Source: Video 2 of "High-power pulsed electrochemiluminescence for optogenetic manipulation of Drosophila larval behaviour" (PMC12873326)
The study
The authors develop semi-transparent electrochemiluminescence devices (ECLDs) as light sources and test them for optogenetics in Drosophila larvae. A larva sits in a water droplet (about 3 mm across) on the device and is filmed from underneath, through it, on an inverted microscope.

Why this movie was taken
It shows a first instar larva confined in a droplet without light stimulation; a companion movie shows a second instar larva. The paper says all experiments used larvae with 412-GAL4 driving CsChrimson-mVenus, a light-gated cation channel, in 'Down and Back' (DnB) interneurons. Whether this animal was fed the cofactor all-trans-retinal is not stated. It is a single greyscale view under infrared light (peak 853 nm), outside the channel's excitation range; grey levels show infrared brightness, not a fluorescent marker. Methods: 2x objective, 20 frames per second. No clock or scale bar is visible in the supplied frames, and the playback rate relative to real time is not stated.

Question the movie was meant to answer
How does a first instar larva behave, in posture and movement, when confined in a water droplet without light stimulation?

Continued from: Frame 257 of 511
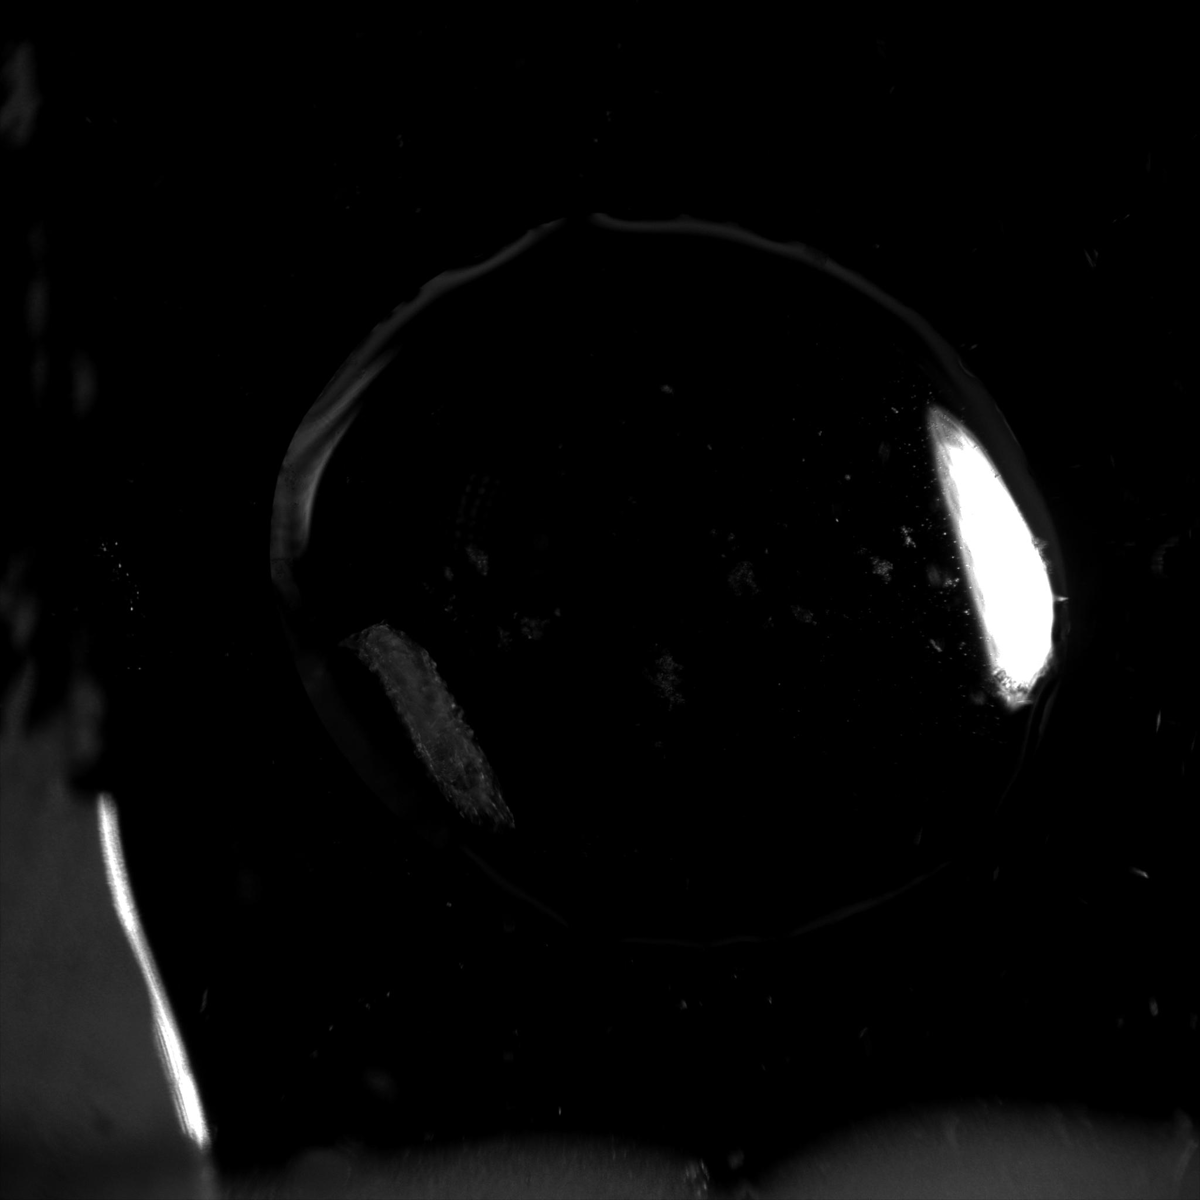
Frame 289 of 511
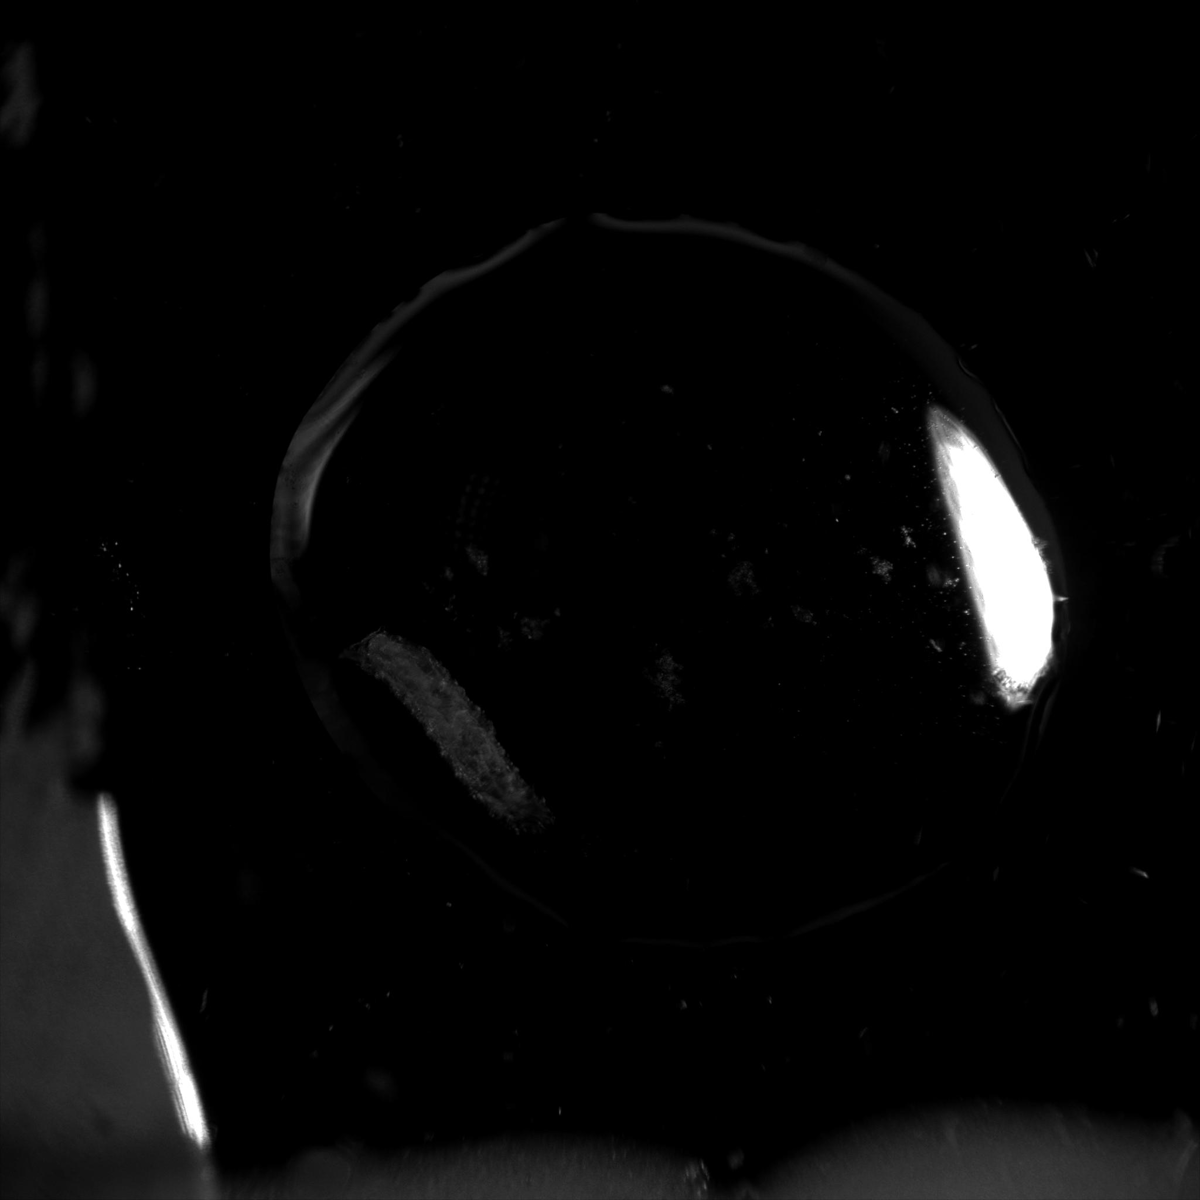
The larva makes another small bend-and-reach stroke, starting with a quick flexion of its flank toward the nearby rim. Its trunk bows toward the droplet's interior while the head end angles rimward, making a shallow arc within the first five or six frames. The larva then unbends more slowly: its head swings inward and reaches out, leaving the body nearly straight, turned roughly 8 degrees and a little under a tenth longer end to end than at the start.

Longitudinal muscles on the rim-facing flank probably contract, then relax, while haemolymph pressure re-extends the front segments. Contraction of the opposite flank may assist the inward swing. The quick onset makes passive settling after the C an unlikely sole cause, although contact with the rim could have triggered the stroke.

The rear barely shifts and still acts as the pivot, so the larva again reorients without clear crawling. The stroke remains far short of the earlier C, with no visible roll, and fits a resumed search.

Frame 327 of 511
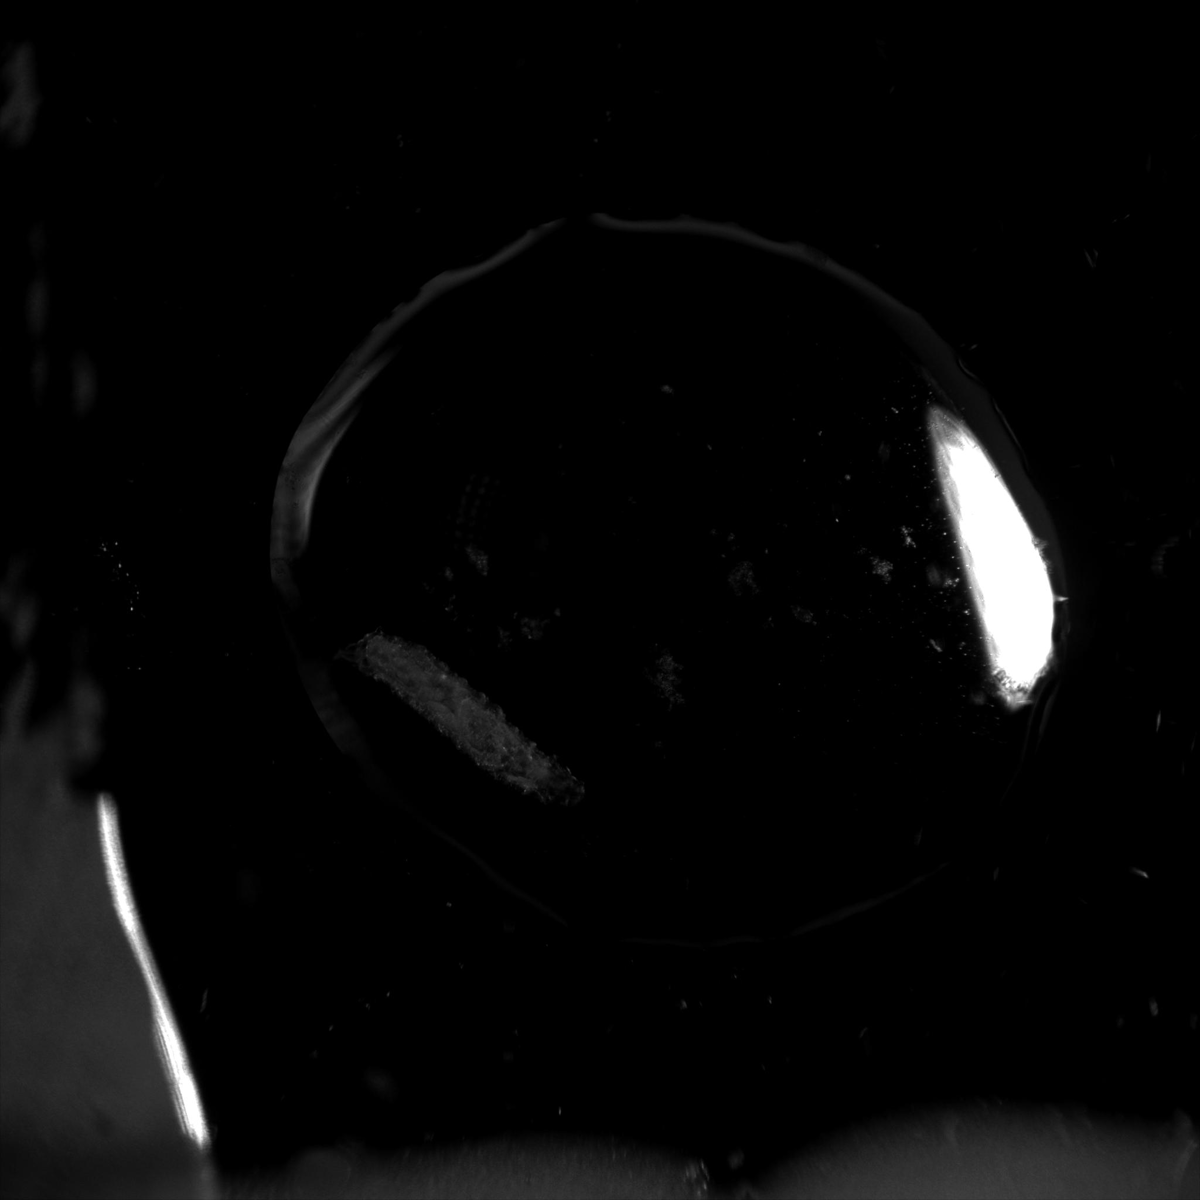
The larva repeats its retract, swing and extend cycle, ending longer and turned farther into the droplet. Its head first swings inward, then draws back until the body is about a tenth shorter end to end. The trunk angles rimward while a narrow tip stays hooked inward, as in the earlier fast sweep. The hook then disappears, and the front re-extends and swings inward again. The body finishes about 10 degrees further round and roughly 6% longer than at the start, with the last few frames nearly settled.

Longitudinal muscles probably shorten both flanks and then relax, letting haemolymph pressure push the front segments out, while uneven left-right contraction steers the reach. As in the first stroke, the front retracts while the rear edges outward toward the rim by about 5% of body length; the rear then slides back in, and the front extends last. The repeat of this order supports a self-generated sequence, though a failed crawling stroke remains possible.

Across the stroke the pointed rim-side end returns nearly to where it was. If it is the tail, its spiracles may be held at the air-water surface for breathing, which would explain the pivot; adhesion at the rim could also hold it, and its free movement in and out argues against a rigid hold. I see no roll or clear travel.

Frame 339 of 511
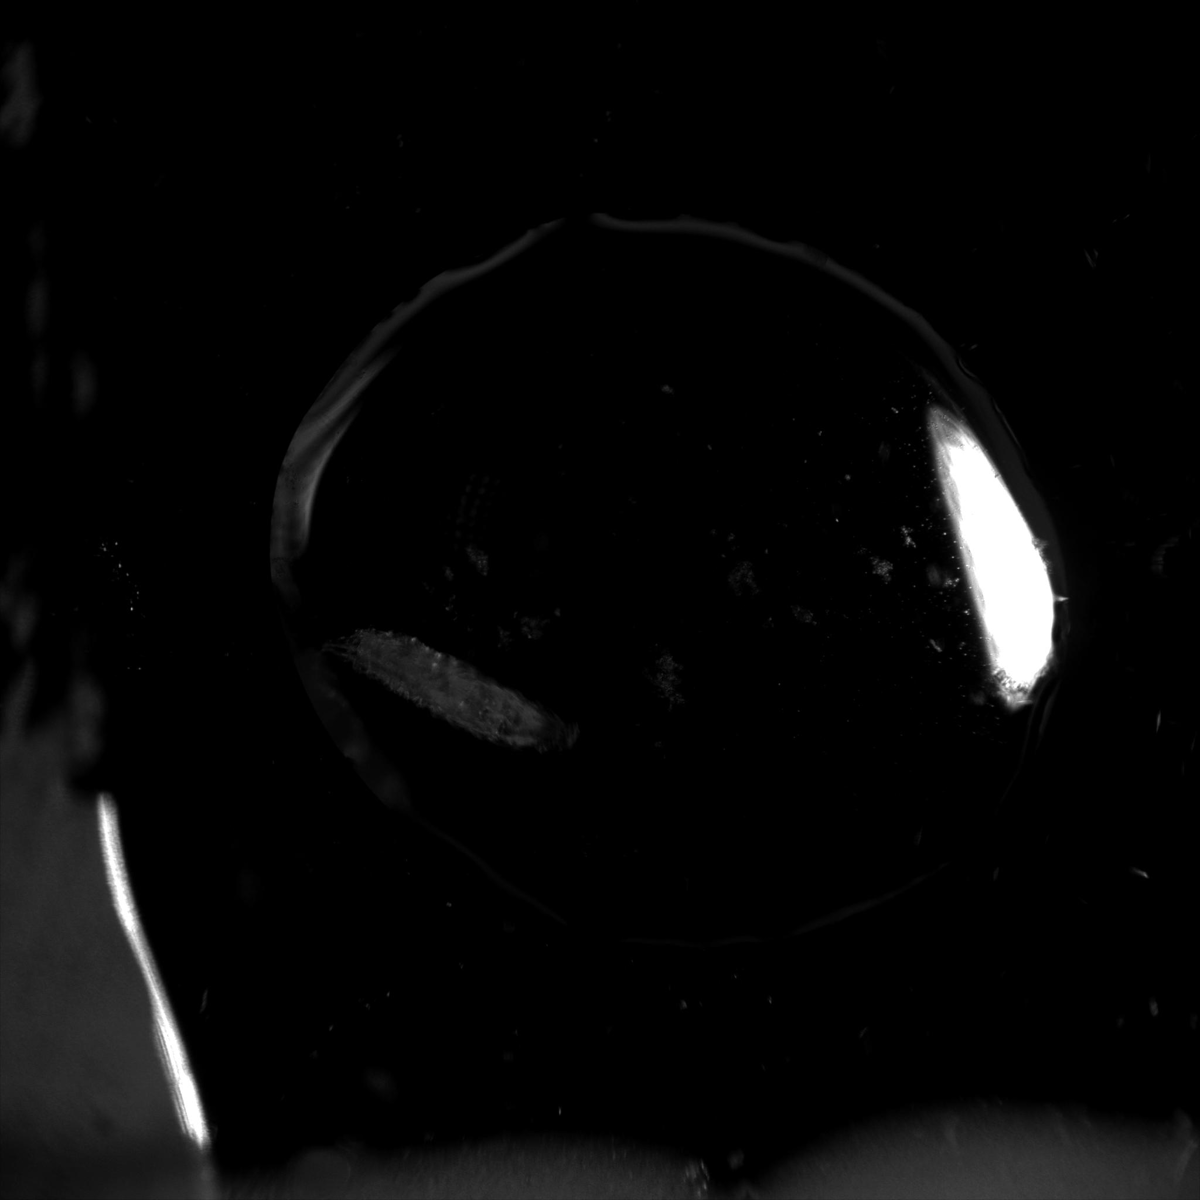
The larva starts the next retraction as it sweeps inward, turning its trunk about 10 degrees farther into the droplet. The head first draws back slightly and reaches out again, then in the last five frames or so swings briskly while the front segments pull tailward, where streaks suggest it is still moving. The body finishes about 7% shorter, with its ends about 6% closer together.

The trunk stays almost straight as it rotates, so the larva is probably steering from its rear segments, with the longitudinal muscles of the interior-facing flank contracting harder there, while both flanks of the front shorten. As in the earlier strokes, the front's retraction carries the rear outward, here by about 4% of body length, and the rear draws out into a longer point toward the rim with fine lengthwise lines. Pressurised haemolymph displaced from the shortening front could extend those segments; adhesion or spiracles at the water's edge could also pull on them.

New bright points on the interior-facing flank could mean a slight twist or just a changed reflection angle; they do not establish a roll. There is still no C-bend or clear crawling.

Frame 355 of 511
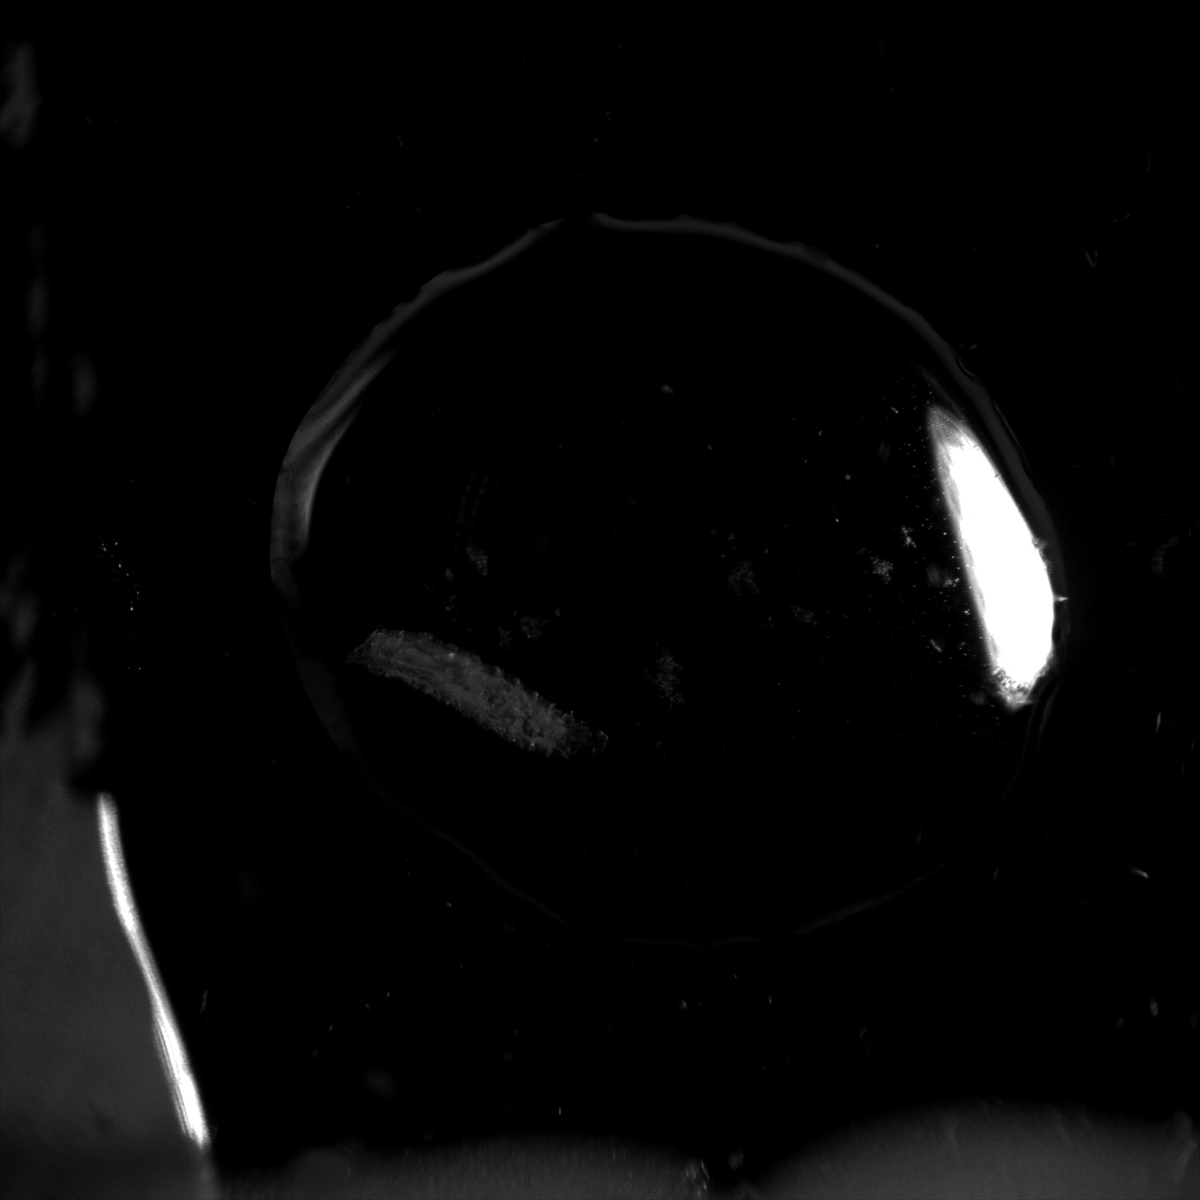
The larva completes the stroke that began with the front's retraction: the rear now pulls in, then the head extends. Over the first five frames or so, the drawn-out rear point shortens and slides inward by about 8% of body length while the head tip stays almost in place, leaving the body a further 7% or so shorter. The trunk arches slightly, bowing toward the droplet's interior. The rear then holds its new position as the front segments push out, and length largely recovers.

Taken alone, rear-then-head order resembles a forward crawling stroke, in which longitudinal contraction starts at the tail and relaxing front segments extend last. But the front had already retracted just before, and the first stroke of the movie ended in the same order, so this looks like the second half of a repeated cycle rather than a new crawling step. Both ends finish about a tenth of a body length further inward than at the start of the interval. Much of that only regains ground the retraction gave up: the rear lies about 4% of body length further in than before the stroke began.

The nearby water edge had brightened as the rear was pushed outward and dims as it withdraws, so the rear probably deforms the meniscus. That fits contact or attachment there, although the body's movement could disturb the edge without any hold. No C-bend or roll is visible.

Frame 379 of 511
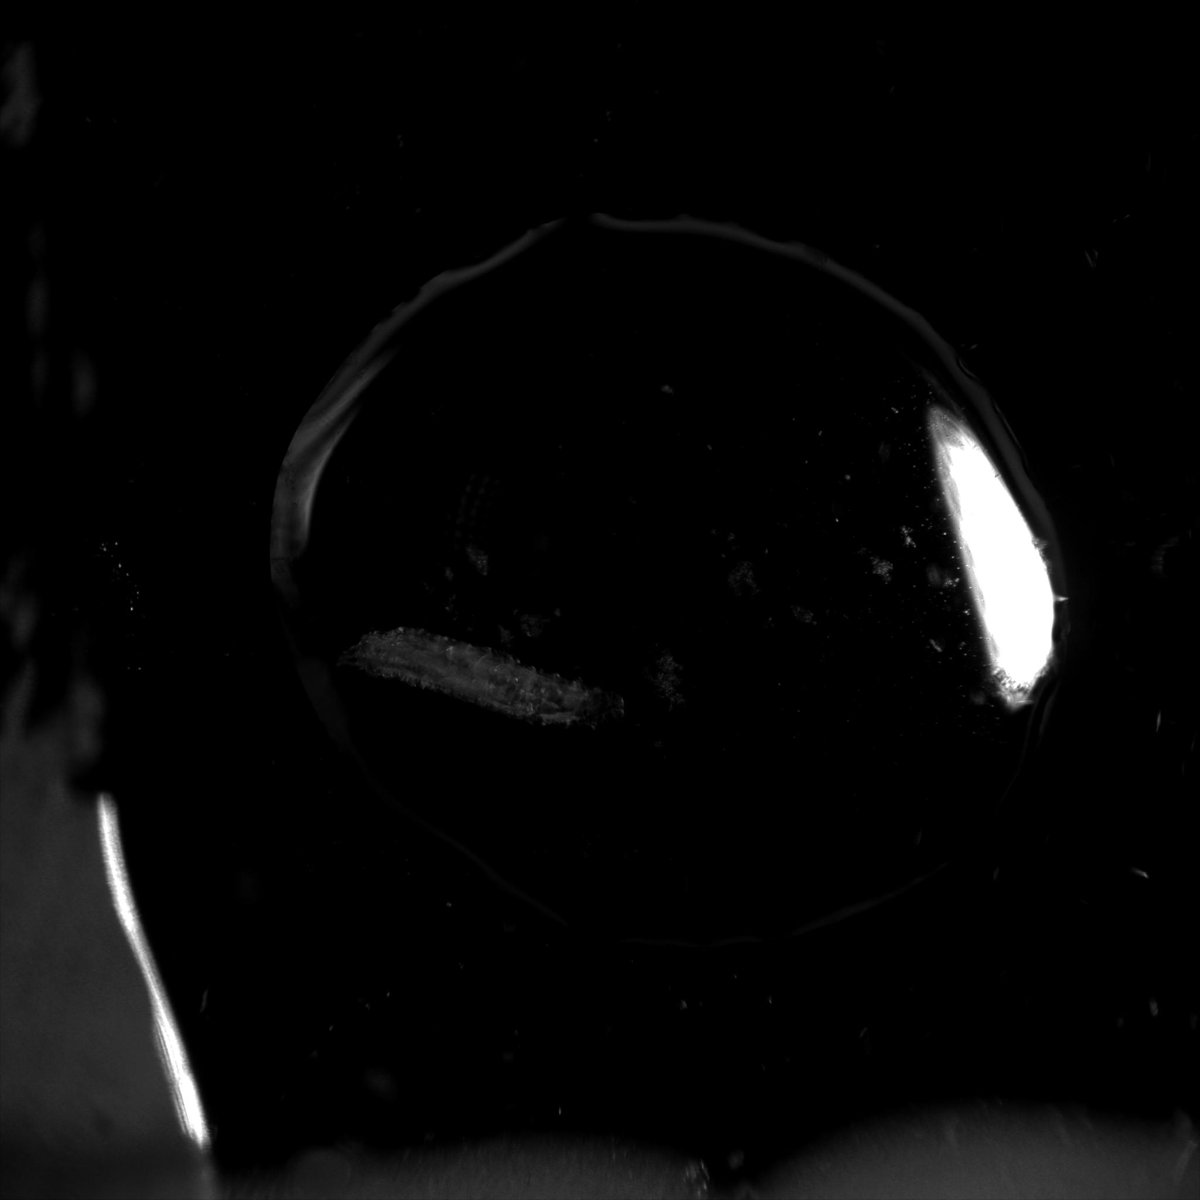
The larva follows its last stroke with a slow reach and inward turn. At the start its head tip is already angled toward the droplet's interior. The trunk then swings into line behind it, leaving the body straighter, turned roughly 9 degrees and about 6% longer end to end. The change is gradual, without the brisk sweep seen earlier.

The longitudinal muscles probably relax across most segments, letting haemolymph pressure lengthen the tube, while slightly stronger tone on the interior-facing flank steers it. Elastic straightening behind an already turned head could look similar.

The rear also creeps back toward the rim by about 3% of body length, giving up most of its small gain from the last stroke. If the denticle belts grip poorly in water, lengthening would push both ends outward, and the larva would keep little of each stroke. A remaining pull from the water's edge is another possibility. No C-bend or roll is visible.

